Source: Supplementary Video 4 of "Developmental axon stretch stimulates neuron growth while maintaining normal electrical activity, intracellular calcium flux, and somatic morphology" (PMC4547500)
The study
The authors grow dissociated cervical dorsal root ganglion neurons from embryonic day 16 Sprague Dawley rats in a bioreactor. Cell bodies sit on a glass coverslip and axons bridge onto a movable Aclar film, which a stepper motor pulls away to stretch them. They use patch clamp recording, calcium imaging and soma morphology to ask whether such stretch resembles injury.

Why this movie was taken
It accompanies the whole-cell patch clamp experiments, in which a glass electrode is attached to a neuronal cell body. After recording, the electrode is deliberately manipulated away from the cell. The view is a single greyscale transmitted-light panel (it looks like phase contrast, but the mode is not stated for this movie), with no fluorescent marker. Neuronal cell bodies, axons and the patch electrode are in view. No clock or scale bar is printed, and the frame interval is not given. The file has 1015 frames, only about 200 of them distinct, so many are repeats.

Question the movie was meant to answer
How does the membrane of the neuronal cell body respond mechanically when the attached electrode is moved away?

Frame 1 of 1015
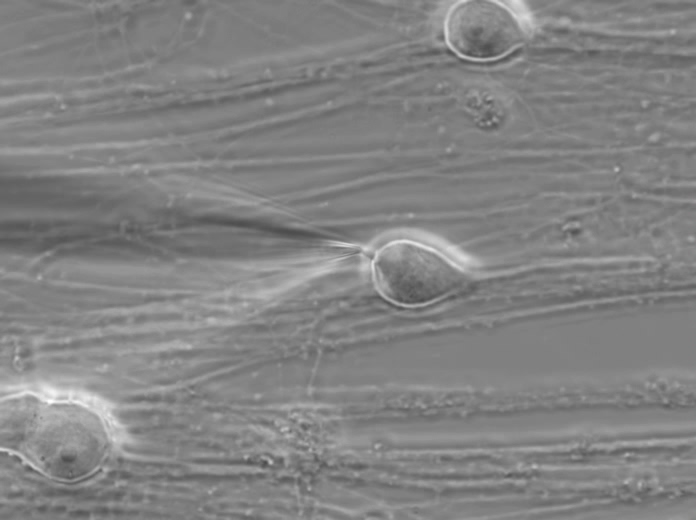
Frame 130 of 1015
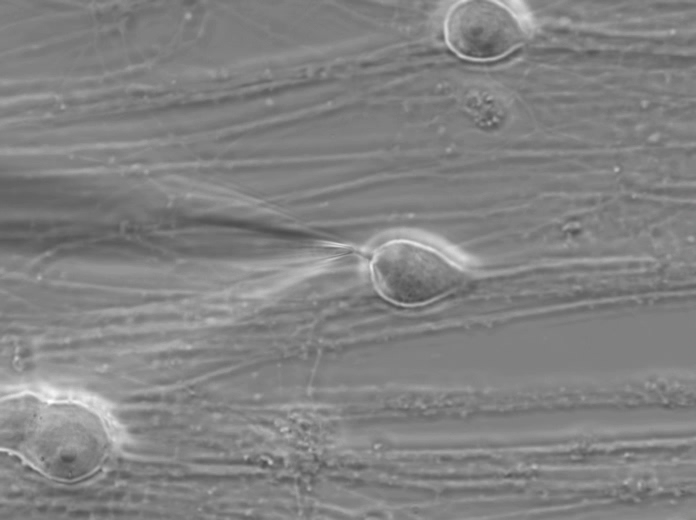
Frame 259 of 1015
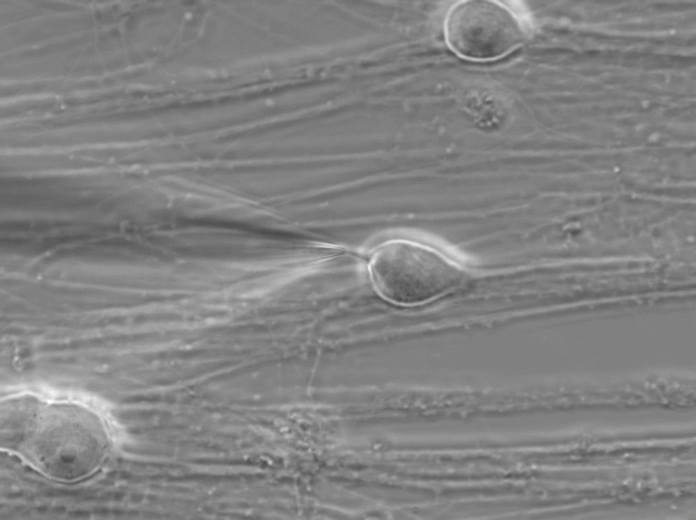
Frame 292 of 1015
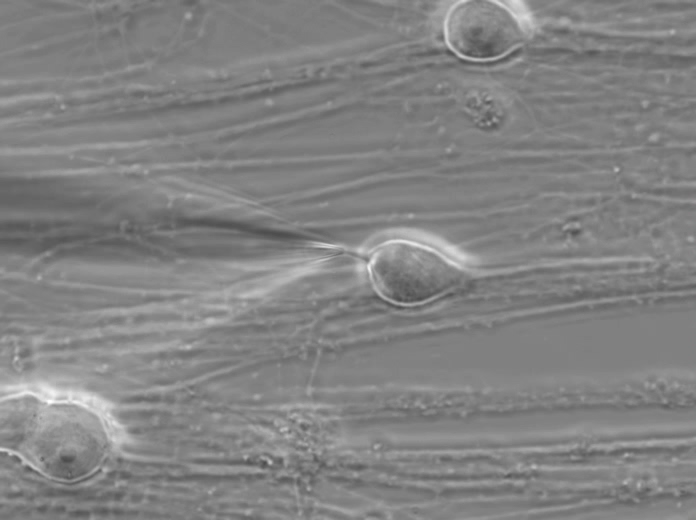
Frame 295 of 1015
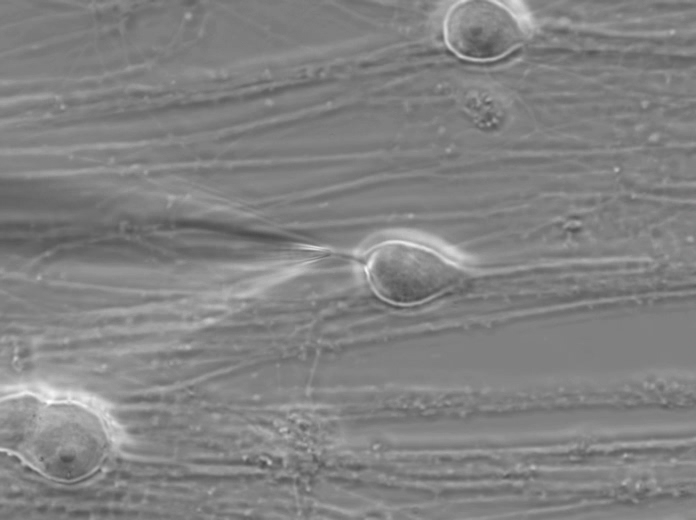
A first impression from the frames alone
The share of the pull passed to the cell body falls during the movie and stays low. Before frame 652 the soma follows by roughly a sixth of the electrode's retreat, and from 661 onward by only a few percent, in slow and faster frame-to-frame withdrawals alike. This looks like a lasting change in mechanical state. Inference: the strand base yielded (cortex detached or fluidised, as in a force plateau once a tether forms), or the slack in the cell's attachments ran out. The switch lies across a probable recording gap, so the event itself was not filmed.

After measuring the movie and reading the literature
Nerve cell body follows the retreating electrode less
In one filmed nerve cell, as a patch electrode draws a strand out of the cell body, the body at first follows by about a tenth to a sixth of the electrode's retreat, but once the strand is long it follows by only about two to five percent; why is untested.

One cell, one pull. Force and pipette height were not measured, the key interval was not filmed, and no repeat exists, so the cause cannot be tested here.

What is seen: a patch pipette backs away from a dorsal root ganglion cell body and draws out a strand. With drift removed, the body moves 2.6 px for 15.8 px of tip retreat in frames 1-293, but 3.0 px for 57.7 px in frames 871-1003. The shares are 0.17 and 0.05; a fit allowing rotation gives 0.11 and 0.03. All three later tip retreats have lower shares than all three earlier ones. Background patches treated the same way give at most 0.019 and 0.002 in those two stretches. The drop is real, three- to fourfold.

Several measurements limit this. The last pull is about eight times faster than the first. A slow window after the second jump (659-719) is also low, but at 0.02-0.04 it is barely above its null of ±0.019. The far pole's movement fits a steady creep per frame as well as a step, so speed may contribute. Around frames 491-600 the pipette probably moved vertically, making the value just before the supposed switch unreliable.

Was there a switch? Two jumps each probably hide hundreds of frames' worth of time. With the second jump counted, a step fits best. Without either, the rotation-corrected data fit a step and a smooth decline about equally; the simpler tracker still prefers the step. An unfilmed recoil could exaggerate the step. So a lasting fall is shown; an abrupt event is not.

The account I favour, at about even odds, is that a longer strand, perhaps fed by membrane flow, is a more compliant spring and adds less tension per step. Late sideways swings of the tip still move the soma, so the strand still carries load. Against it, the share stays flat while the strand first doubles, one earlier sideways swing gives an inconsistent slope, and I could not detect thinning. Membrane release from the cortex and tightening attachments remain open; near and far sides of the soma fall together once rotation is fitted.

The paper says only that the membrane stretched 50 μm before disconnecting. Figures 2, 3, 4, 5 and 9 do not show the withdrawal. The nearest work I opened, tethers pulled from neuron cell bodies (PMC3701085), already reports force that rises, then drops to a steady value; leukocyte tethers and DRG axons behave similarly. What is left is a soma-motion readout in one cell: real, but ordinary.

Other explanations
1. Discrete lasting yield at the strand base (cortex detachment, crossover to a force plateau). For: step fits above; crossover is established for tethers (PMC8230032, PMC9887938). Against: event not filmed; affine data without gaps do not separate step from smooth; the soma is pulled further in 871-1003, so no strict plateau. About 20%.
2. Slack in the attachments ran out, or the axon side stiffened. For: in translation-only patches the far pole's share falls more (0.127 to 0.020) than the interior's (0.166 to 0.052). Against: the affine fit shows near and far falling alike (0.103 to 0.027; 0.124 to 0.027) with little soma strain, which does not itself exclude a stiffer anchor of the whole soma; sideways coupling fell only modestly. About 15-20%.
3. Faster late pulling with a slow soma. For: far-pole speed per frame is nearly equal in both phases (0.0076 v 0.0087) while the tip is 8 times faster; one creep rate fits the far pole as well as a step (0.077 v 0.078). Against: creep fits the interior worse (0.248 v 0.081), and the slow 659-719 window is low. About 10%.
4. Vertical pipette motion. Tip sharpness falls at 491-600 and again at 657/659, so the geometry changed. A moderate tilt should not give 3-4 fold (inference); height was not measured. About 5-10%.
5. Drift or tracking error. Rejected for the main contrast by the null control and synthetic shifts.
These can combine.

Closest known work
Nearest: PMC3701085 (opened, passages). Tethers pulled from neuron cell bodies, neurites and growth cones; force rises to a maximum, then drops to a steady value of about 15 pN. Same: load on the cell stops growing with extension. Differs: mouse central neurons, bead and tweezers, no patch pipette or soma displacement.
PMC8230032 (opened, passages): neutrophil tether review; viscoelastic rise, crossover when membrane separates from cytoskeleton, then flow toward a plateau. Differs: leukocytes, calibrated force.
PMC9887938 (opened, passages): tethers from axons and fibroblasts; peak force attributed to local membrane-cortex detachment, then a lower steady force. Differs: no soma displacement.
PMC7190353 (opened, passages): chick DRG axons soften and relax under strain, tension tending to saturate. Differs: axon, not a strand from the soma.
Left as new: only the soma-displacement readout of this behaviour in one whole-cell patched rat DRG neuron.

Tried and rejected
Stage drift and tracker bias as causes. Constant share (far worse fit). Per-frame creep for the interior (0.248 v 0.081); it does fit the far pole, so rate effects are not excluded. Soma stretching from translation-only patches: not upheld by the affine fit. Strand thinning: not detected, measurement unreliable. Sideways swings as a clean force gauge: return at 405-465 disagrees. Video 1 as a repeat: no withdrawal.

